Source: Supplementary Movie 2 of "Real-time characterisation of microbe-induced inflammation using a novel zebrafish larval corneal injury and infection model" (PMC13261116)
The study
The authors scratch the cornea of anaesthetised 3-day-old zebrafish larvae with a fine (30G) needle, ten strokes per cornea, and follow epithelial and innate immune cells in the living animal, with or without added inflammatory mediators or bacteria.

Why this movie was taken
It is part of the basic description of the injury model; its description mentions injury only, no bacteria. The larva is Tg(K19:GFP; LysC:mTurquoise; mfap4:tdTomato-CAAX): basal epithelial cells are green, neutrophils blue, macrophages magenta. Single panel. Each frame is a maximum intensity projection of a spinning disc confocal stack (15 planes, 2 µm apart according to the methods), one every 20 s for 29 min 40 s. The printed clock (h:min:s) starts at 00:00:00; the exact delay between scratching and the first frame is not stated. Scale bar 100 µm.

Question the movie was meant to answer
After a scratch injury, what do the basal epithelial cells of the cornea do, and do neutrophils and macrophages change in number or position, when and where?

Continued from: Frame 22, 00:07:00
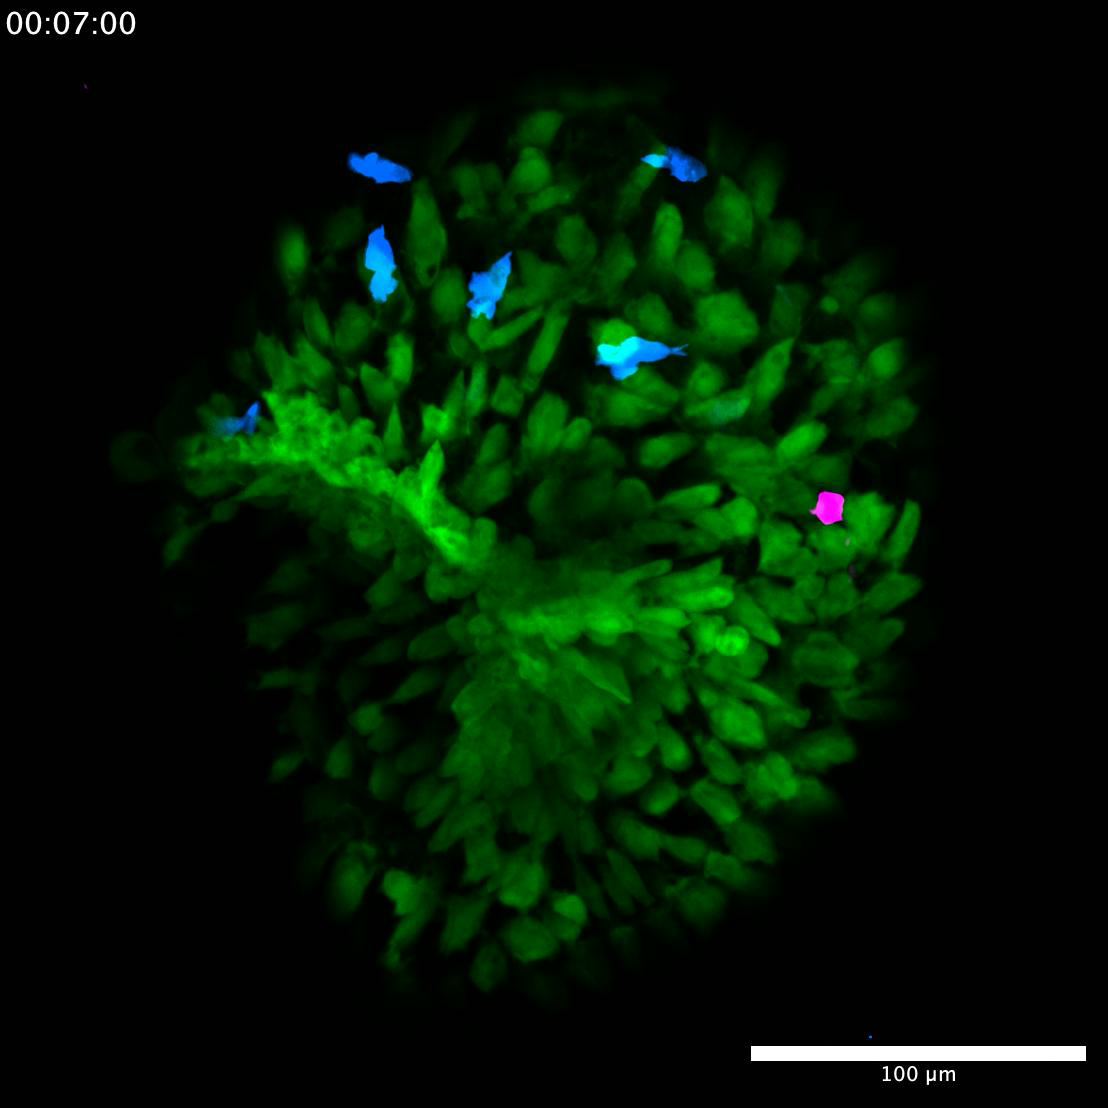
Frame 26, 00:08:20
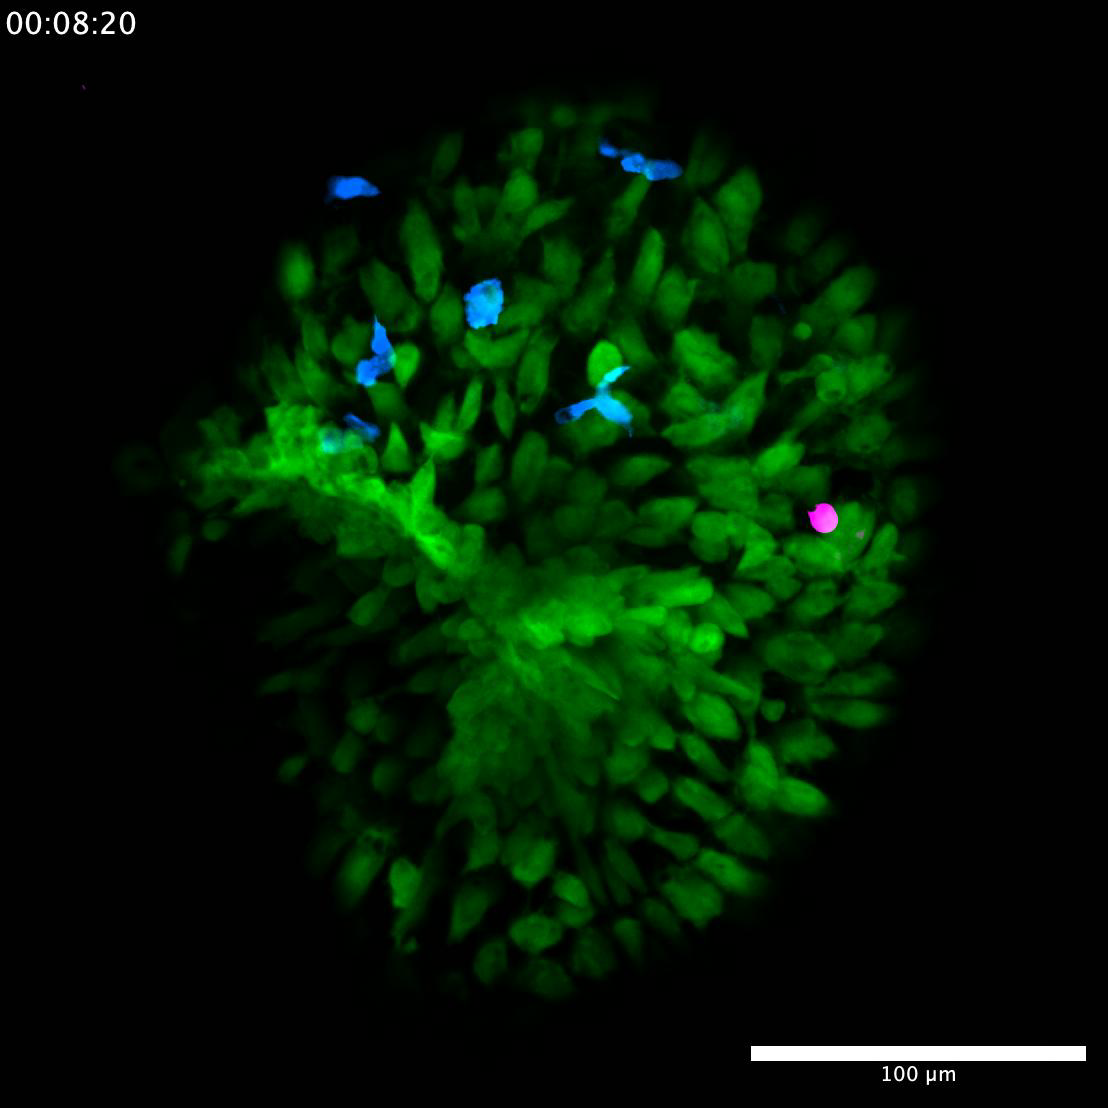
The neutrophil front is now reaching the wound's flank, and its fastest cells are crawling well ahead of the sheet. The neutrophil at the outer fold travels about 30 µm in 80 s into the crowded basal cells. Its LysC signal dims and overlaps with K19 before part of it emerges beyond them, suggesting passage over or under the pile-up, which the projection cannot distinguish. Another advances about 27 µm at a steady pace while basal neighbours move only about 7 µm.

The leading neutrophil slides its body past the rounded basal cell and splits its front in two, but its tail still overlaps that cell at 08:20. Nothing is engulfed, so this is contact without phagocytosis so far. A fourth rounds up and moves only about 6 µm, much like its neighbours, so it may be carried. The other two stay at the rim, keeping the count at six.

The macrophage retracts its protrusions and rounds, barely moving; the fainter mfap4 speck flickers about 12 µm rimward of it, either a thin part of the same cell at another depth or a separate fragment. Basal convergence continues at roughly 5–12 µm, but the peripheral hole is clearly open again, so its narrowing was not lasting closure.

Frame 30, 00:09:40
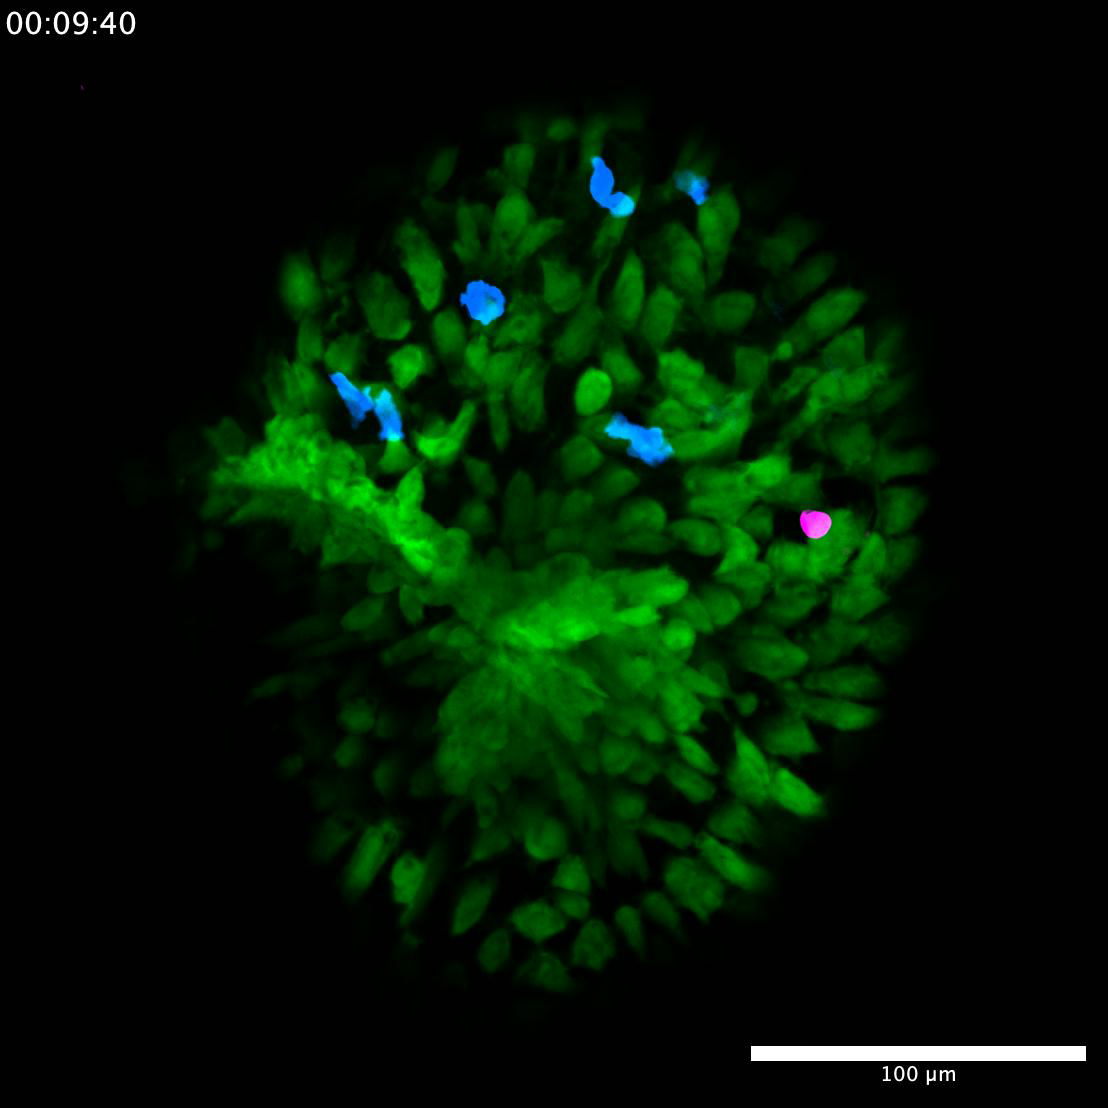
Neutrophils are now searching the wound's flank rather than advancing steadily. The cell in the crowded fold backs out toward the rim, meets the neutrophil behind it, and the two overlap before separating side by side. They probably crossed, one heading wound-ward, but their shared LysC signal hides which is which. The leader's side arm retracts and its other front wins, carrying it about 15 µm obliquely inward. Its tail lets go of the rounded basal cell only after about 09:20; that basal cell remains whole, arguing against engulfment.

The rounded neutrophil holds position within about 1 µm while basal neighbours slide about 5 µm past, weakening my idea of carriage. One rim cell fades out and another LysC-positive body emerges, possibly split from a pair I counted as one.

The rounded macrophage shifts only about 3 µm, perhaps with the sheet. Basal convergence continues, mostly 4–9 µm in 80 s, probably slowing; the peripheral hole persists.

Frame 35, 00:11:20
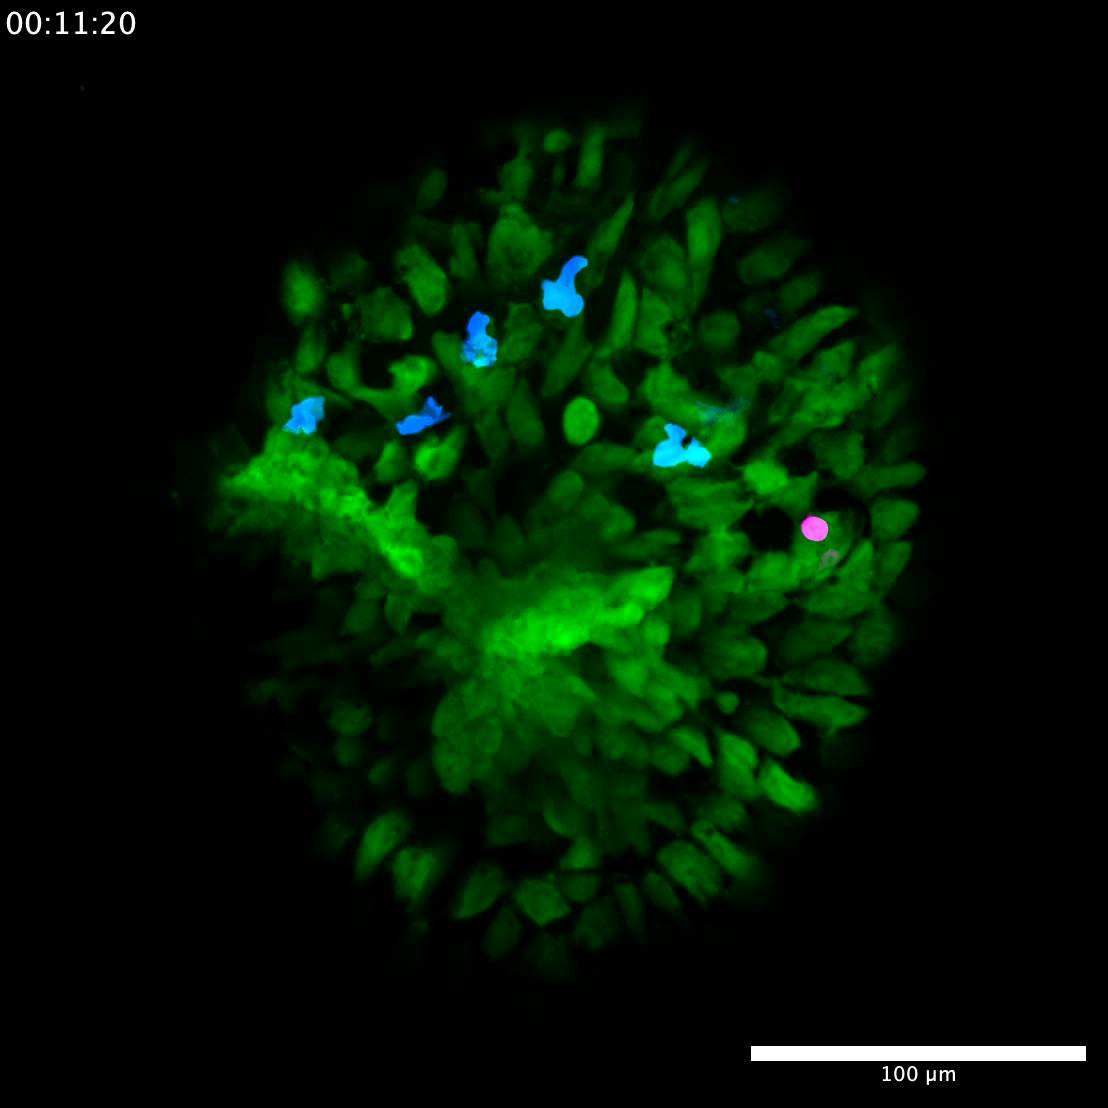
Neutrophils now follow clearly different paths, fitting individual searching more than a shared march to one target. The rim neutrophil is fastest, crawling about 33 µm inward while neighbouring basal cells move about 8–10 µm. It forks its front midway, then continues along the wound-ward arm. The rounded neutrophil repolarises and moves about 12 µm, so its pause was temporary. The pair at the outer fold separates: one retreats about 16 µm toward the rim, while the other turns sideways away from the fold instead of pressing wound-ward. The leader also turns sideways, ending three-lobed. The dim rim cell breaks into patches and fades, probably leaving the imaged depth; five neutrophils remain distinct, none at the seam.

Basal cells still converge by roughly 3–10 µm in 100 s, slower than early on, and the rounded basal cell travels inward intact. A second gap, about 13 µm wide, opens on the macrophage's wound-ward side, suggesting that continued pulling strains contacts. The macrophage stays round and nearly stationary.

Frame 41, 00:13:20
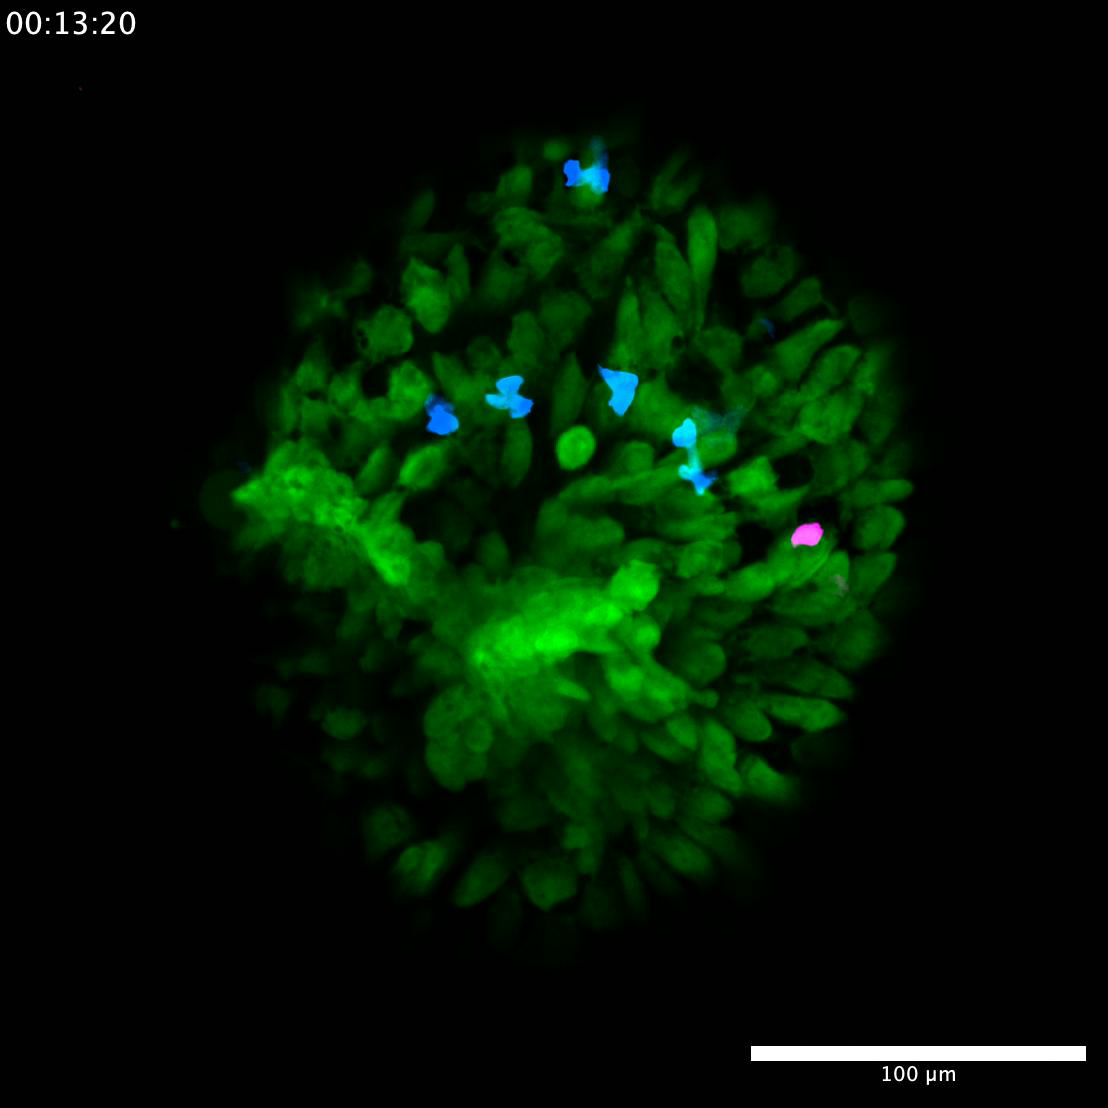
Neutrophils are turning over in the cornea rather than simply accumulating. The one retreating from the outer fold reaches the rim and disappears by about 13:00, either leaving or passing out of the imaged depth. At about 12:40 another emerges at the rim on the path used by earlier arrivals, so five remain clear.

The fastest neutrophil crawls about 34 µm inward, slowing after the first 40 s, while the rounded basal cell moves only about 8 µm. A second advances about 19 µm, brushes the sideways-turned neutrophil near 12:00, and separates from it; that neighbour shifts only about 6 µm. The leader contracts, then stretches inward as two lobes joined by a narrow neck, probably squeezing between basal cells. None is clearly at the seam.

The macrophage ends its rounded phase, putting out a short protrusion and lengthening, but moves only about 3 µm: it probes without advancing. A small mfap4-positive fragment beside it, nearly touching around 12:00, moves about 8 µm rimward and dims, so either a piece has been shed or a deeper part of the same cell comes and goes.

Basal cells still converge by roughly 3–8 µm in 120 s, a further slowdown, and gaps beside the macrophage persist.

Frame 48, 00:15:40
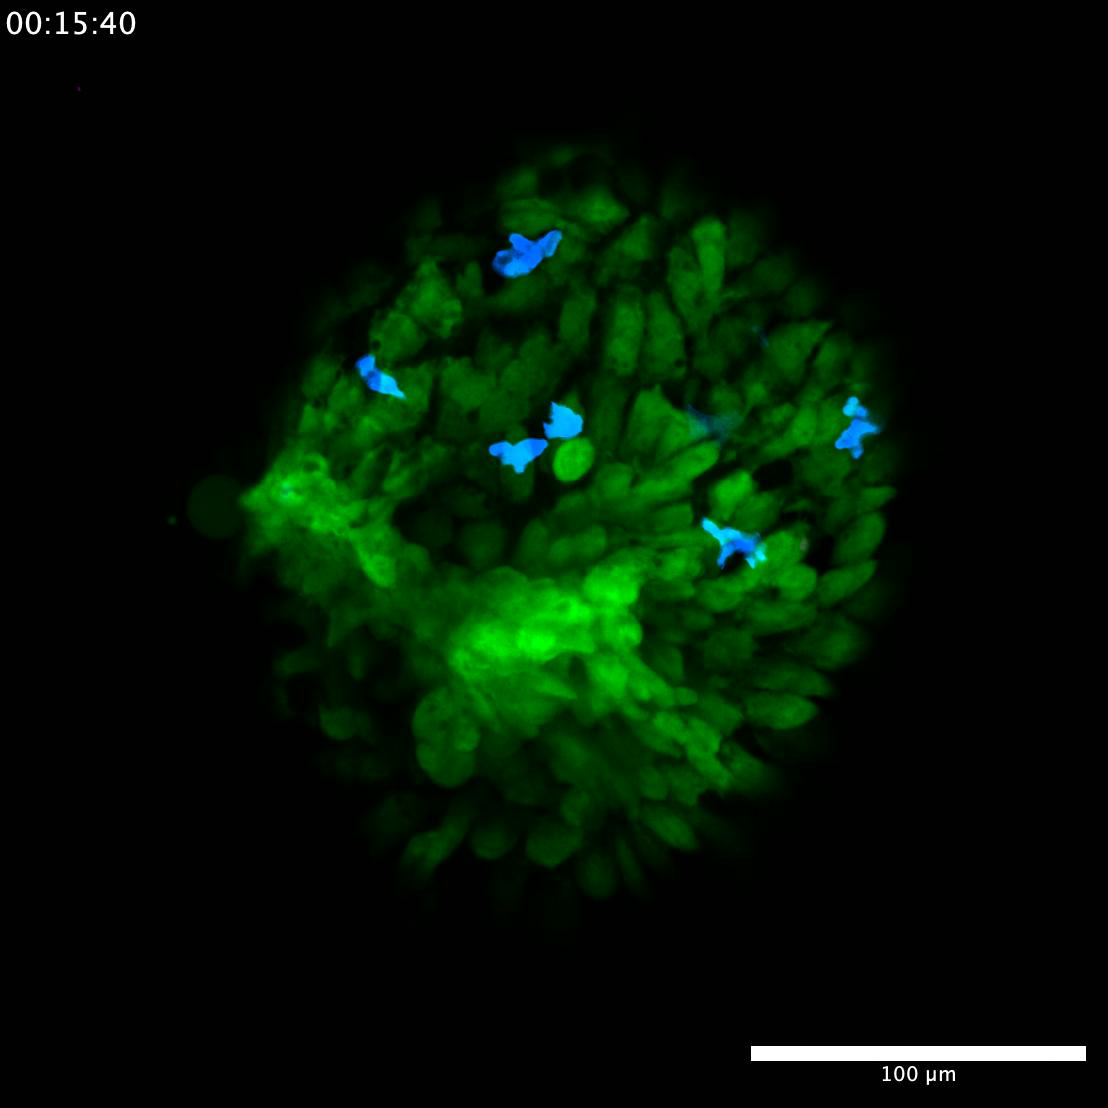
Innate surveillance is shifting rather than building up at the wound. The macrophage shrinks from about 14:00, narrows to a sliver by 15:00 and is gone by 15:40. It entered by expanding in place, so it has probably sunk below the imaged depth, though fragmentation is possible. The leading neutrophil stretches into a thin rod, then turns toward that area, advancing about 28 µm; no contact is visible.

Two neutrophils converge on the rounded basal cell, run together as one LysC-positive mass across its rim from about 14:20, and separate by 15:40 with uncertain identities. The cell stays whole and shifts only about 4 µm, so there is no engulfment; inspection of that cell and a chance meeting of two neutrophils look the same here. Another retreats about 22 µm rimward, the rim newcomer crawls about 30 µm inward, and a sixth enters at the macrophage-side rim, a new entry sector. None reaches the seam.

Lower rim basal cells still move 7–11 µm inward, while many on the neutrophil side broaden and close spaces, perhaps restoring contacts. Gaps near the macrophage's former position persist.

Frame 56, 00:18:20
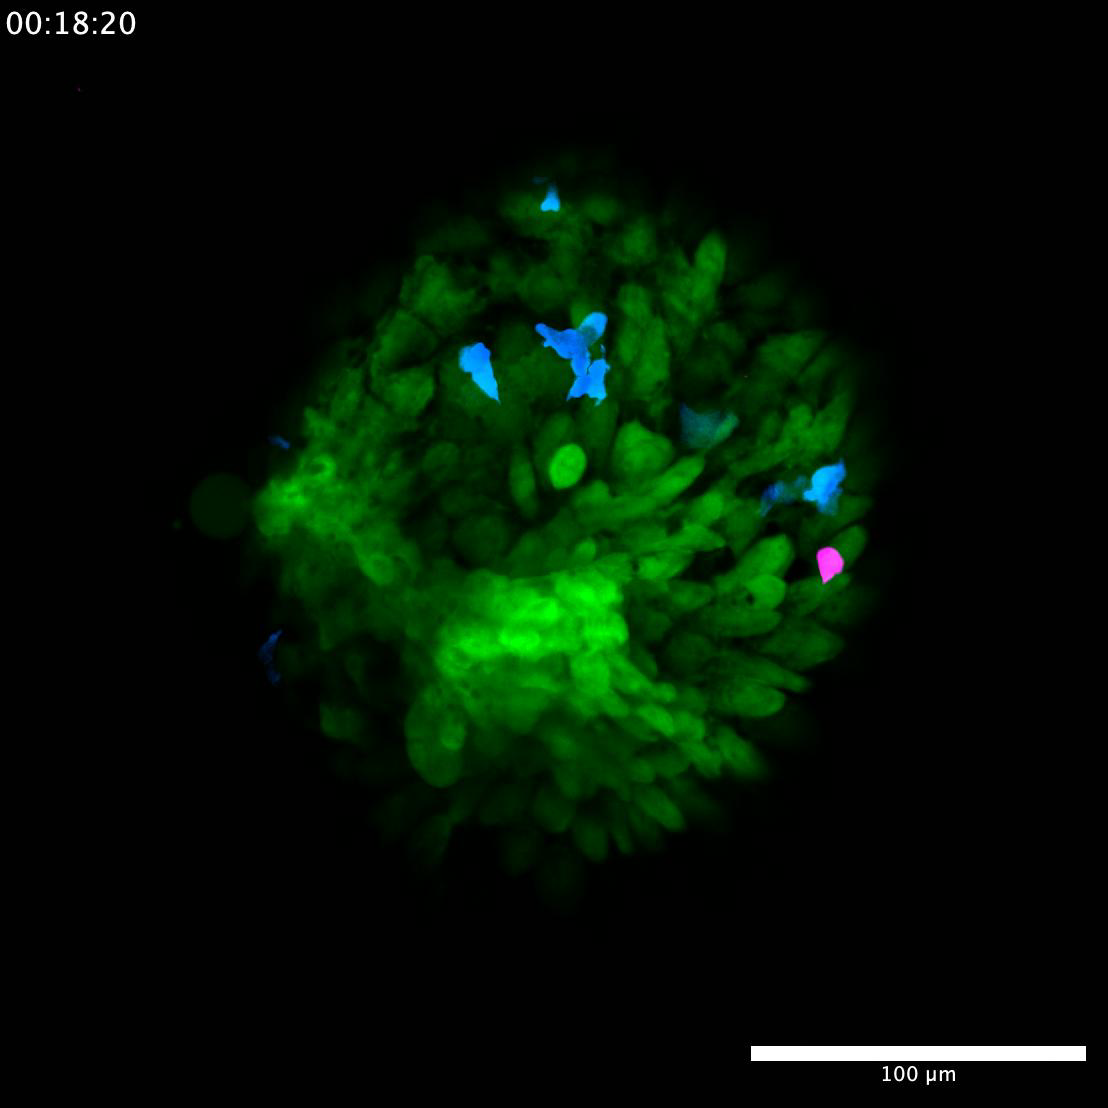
Neutrophils are now drawing back from the wound flank while the macrophage resurfaces. The mfap4-positive body reappears by 16:00 beside its former position, grows to about 10 µm and slides about 10 µm rimward, against the inward-moving sheet. This supports sinking and rising through the imaged depth over fragmentation, and suggests active movement. The leading neutrophil comes within a few µm of it, then turns away, travels about 18 µm and dims near the macrophage-side rim neutrophil, so the approach was brief.

The two neutrophils at the rounded basal cell withdraw about 27 and 15 µm, leaving it intact; the rim newcomer loops inward and overlaps one of them by 18:20. The earlier retreating cell fades at the rim, another LysC-positive body runs about 34 µm along the outer fold's edge and dims, and one more emerges at the rim. Exchange therefore continues without accumulation at the seam.

Basal cells still converge by roughly 4–10 µm in 160 s, and gaps near the macrophage persist.

